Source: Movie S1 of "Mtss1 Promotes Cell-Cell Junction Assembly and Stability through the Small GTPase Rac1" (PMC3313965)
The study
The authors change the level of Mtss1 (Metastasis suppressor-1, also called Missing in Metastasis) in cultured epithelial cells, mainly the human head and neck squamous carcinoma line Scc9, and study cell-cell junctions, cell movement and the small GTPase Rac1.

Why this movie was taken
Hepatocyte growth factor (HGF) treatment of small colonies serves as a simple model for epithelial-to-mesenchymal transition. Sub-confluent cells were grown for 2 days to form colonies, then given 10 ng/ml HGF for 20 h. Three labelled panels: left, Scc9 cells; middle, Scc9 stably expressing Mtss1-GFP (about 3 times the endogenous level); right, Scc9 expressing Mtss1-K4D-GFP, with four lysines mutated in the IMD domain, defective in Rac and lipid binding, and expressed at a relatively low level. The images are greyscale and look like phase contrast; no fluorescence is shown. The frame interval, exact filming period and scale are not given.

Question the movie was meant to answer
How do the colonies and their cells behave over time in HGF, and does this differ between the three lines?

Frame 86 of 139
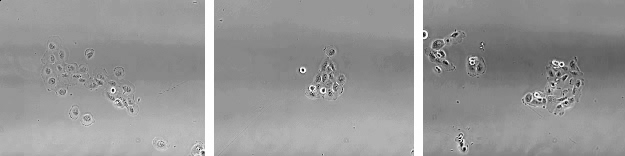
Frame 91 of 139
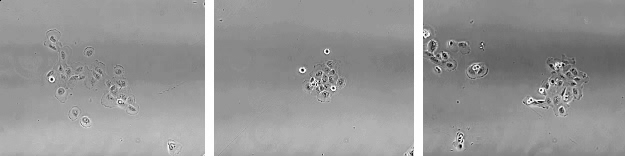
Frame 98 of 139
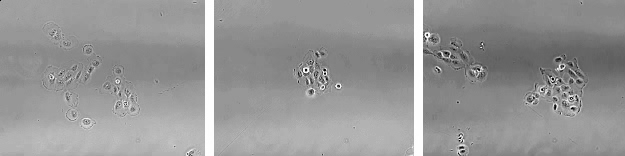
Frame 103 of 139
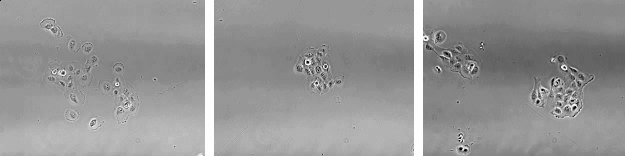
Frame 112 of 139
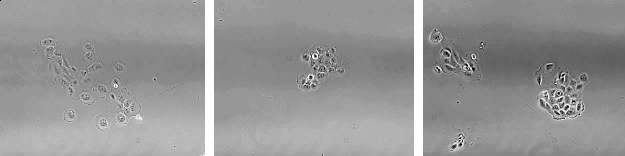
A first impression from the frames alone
Possible cell-in-cell structure forming in the smaller K4D island. Seen: at 83-87 two, then about three, small bright rings stack on a spread pair. At 91 two rings share one oval halo between flattened cells, and at 95 a bright contour encloses a crescent. From about 111 to 139 a cluster of bright rings condenses into one outlined oval with internal structure that moves with the island. Known: entosis, in which one epithelial cell invades another through cadherin contacts and actomyosin contractility, occurs in carcinoma cells and can be triggered by mitotic rounding; crescent shapes and vacuole-like halos are typical cues. Inference: rounded cells with weak substrate contact may be taken in by neighbours, an outcome other than staying attached or being left behind. Phase contrast cannot tell inside from on top.

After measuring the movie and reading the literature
Rings from cell division mimic an engulfed cell
Bright rings that look like one cell swallowing another in a small tumour-cell island come at least partly from cells rounding up to divide beside an older rounded body; whether the clump left at the end lies inside a cell or on top of one cannot be told from these images.

The deciding test, optical sections with a membrane label, cannot be run, and the source paper has none for this event. Everything below concerns one cluster in one movie.

The first reader saw bright rings stack, share a halo and condense into an oval in the smaller K4D island, and suggested entosis. The rings are there, but their history is more ordinary.

At frame 78 the detached cluster holds an upper spread cell, two lower spread cells and one bright ring. That ring is old: a tracker finds it in 55 of 55 frames from 33 to 87, scoring 116-197 against a random-site 99th percentile of 102. At 82 the upper cell contracts, at 83-85 it is a second ring, at 86 a bar, at 87 two rings. The "three rings" are thus best read as two daughters plus the old body. From 88 they cannot be told apart. The bright contour and crescent at 93-97 look like daughters flattening across the pair, but that is inference; three rings had become two by 91-92 and I could not follow both daughters to spread cells.

At 107 two more cells round up. The lower becomes two bodies by 111. The upper makes a figure-of-eight, then leaves one smaller ring with no second daughter identified. So 2 of 3 roundings are clear division-like figures and one is ambiguous. By eye, that small ring then joins two others at 119-123 to form the oval; the tracker did not confirm this. The oval is mostly about 9 by 6.5 pixels against 6-8 for single rounded cells, room enough for two small touching bodies, and no host cytoplasm or crescent nucleus can be traced around it.

Rings and clumps are not special to K4D. They occur in both other panels. In the Mtss1-GFP panel one round cell stays a ring for 39 of 39 tracked frames while the colony comes to surround it in projection. Clumps persist in both lines of Movie S3.

I put divisions beside retained rounded bodies at about 75%. Cause, death, position above or inside, and any effect of K4D are untested. Real enclosure of the final oval is not excluded (about 13%). A concentric figure in the larger island, frames about 106-138, deserves a z-stack first.

The paper's text and Figure 1 do not mention or mark the event. The nearest opened work, PMC5505699, already shows mitosis-driven entosis in adherent epithelium with enclosure proved; PMC5624876 shows entosis in adherent A431. Only the setting would be new.

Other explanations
(1) True cell-in-cell or mitotic entosis, about 13%. For: it starts from dividing cells, as in PMC5505699; the daughters are lost from view at 88-97; the oval outline persists. Against: the lower ring predates the event in 55 of 55 frames and 2 of 3 roundings look like ordinary divisions; the oval is about 9 x 6.5 px, little larger than one rounded cell; no crescent host nucleus or clear vacuole is resolved. Needed and not available: optical sections.
(2) Non-professional phagocytosis of dead bodies by a neighbour, about 7%. For: the small ring at 113-118 is smaller than its parent (11-17 vs 26 px2). Against: enclosure is not seen.
(3) A vacuolated or multinucleate cell seen from above, about 4%. For: internal structure. Against: by eye, separate rings enter the clump at 119-123, though the tracker could not confirm this.
(4) Compression or halo artefact as the whole story, about 1%: the objects persist and move coherently, although fine contours at this size are affected by compression and interpolation.

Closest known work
Nearest: PMC5505699 (opened). Mitosis drives entosis in adherent epithelium; in every live event analysed the inner cell entered during or shortly after mitosis. Same: dividing rounded cells beside spread neighbours. Different: Cdc42-depleted 16HBE, enclosure shown by confocal and serial-block EM. Left as new: only the setting (Scc9 K4D in HGF), and only if enclosure were shown.
PMC5624876 (opened): entosis in adherent A431 and MCF7 at 1.5-2%, phase contrast matched with SEM on the same cells; stages of about 1, 7, 3, 3 and >24 h. Same: epidermoid carcinoma line, adherent, phase contrast. Different: crescent host nucleus, large vacuole, enclosure proved.
PMC7563411 (opened): review; criteria of cell within a cell, crescent host nucleus and entotic vacuole; association with outcome in head and neck carcinoma.
PMC9280122 (opened at search terms): review of cell-in-cell events in oral squamous carcinoma.
PMC10572403 (not opened, abstract only): cell-in-cell in HSC3 oral carcinoma spheroids.
PMC4696517 (not opened, abstract only): MDCK mitotic cells can escape confinement and both daughters return; closest to the ordinary explanation.
My searches found no paper on Mtss1/K4D or HGF scattering with cell-in-cell; title/abstract search only.

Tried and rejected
Radial-profile ring sizing: rejected, because the fit jumped between neighbouring rings. Automatic ring counts per panel: rejected, because it found 0 objects on the visible oval and missed clumps, so no rate comparison between lines is claimed. Tracking the upper ring from 109 into the oval: failed (scores 39-125, position hops), so the merge at 119-123 rests on the eye. Thresholded area of the oval is unstable when the outline opens (16-56 px2); I rely on the axes at 127-133, where most frames give about 8.6-10.1 x 5.4-6.6 px. Setting the frame interval by matching Figure 1B stills: not possible, figures are not in the sandbox; durations are in frames only. A Ca2+-free comparison as a test of cadherin-driven entry: rejected, because clumping in S3 says nothing about enclosure.

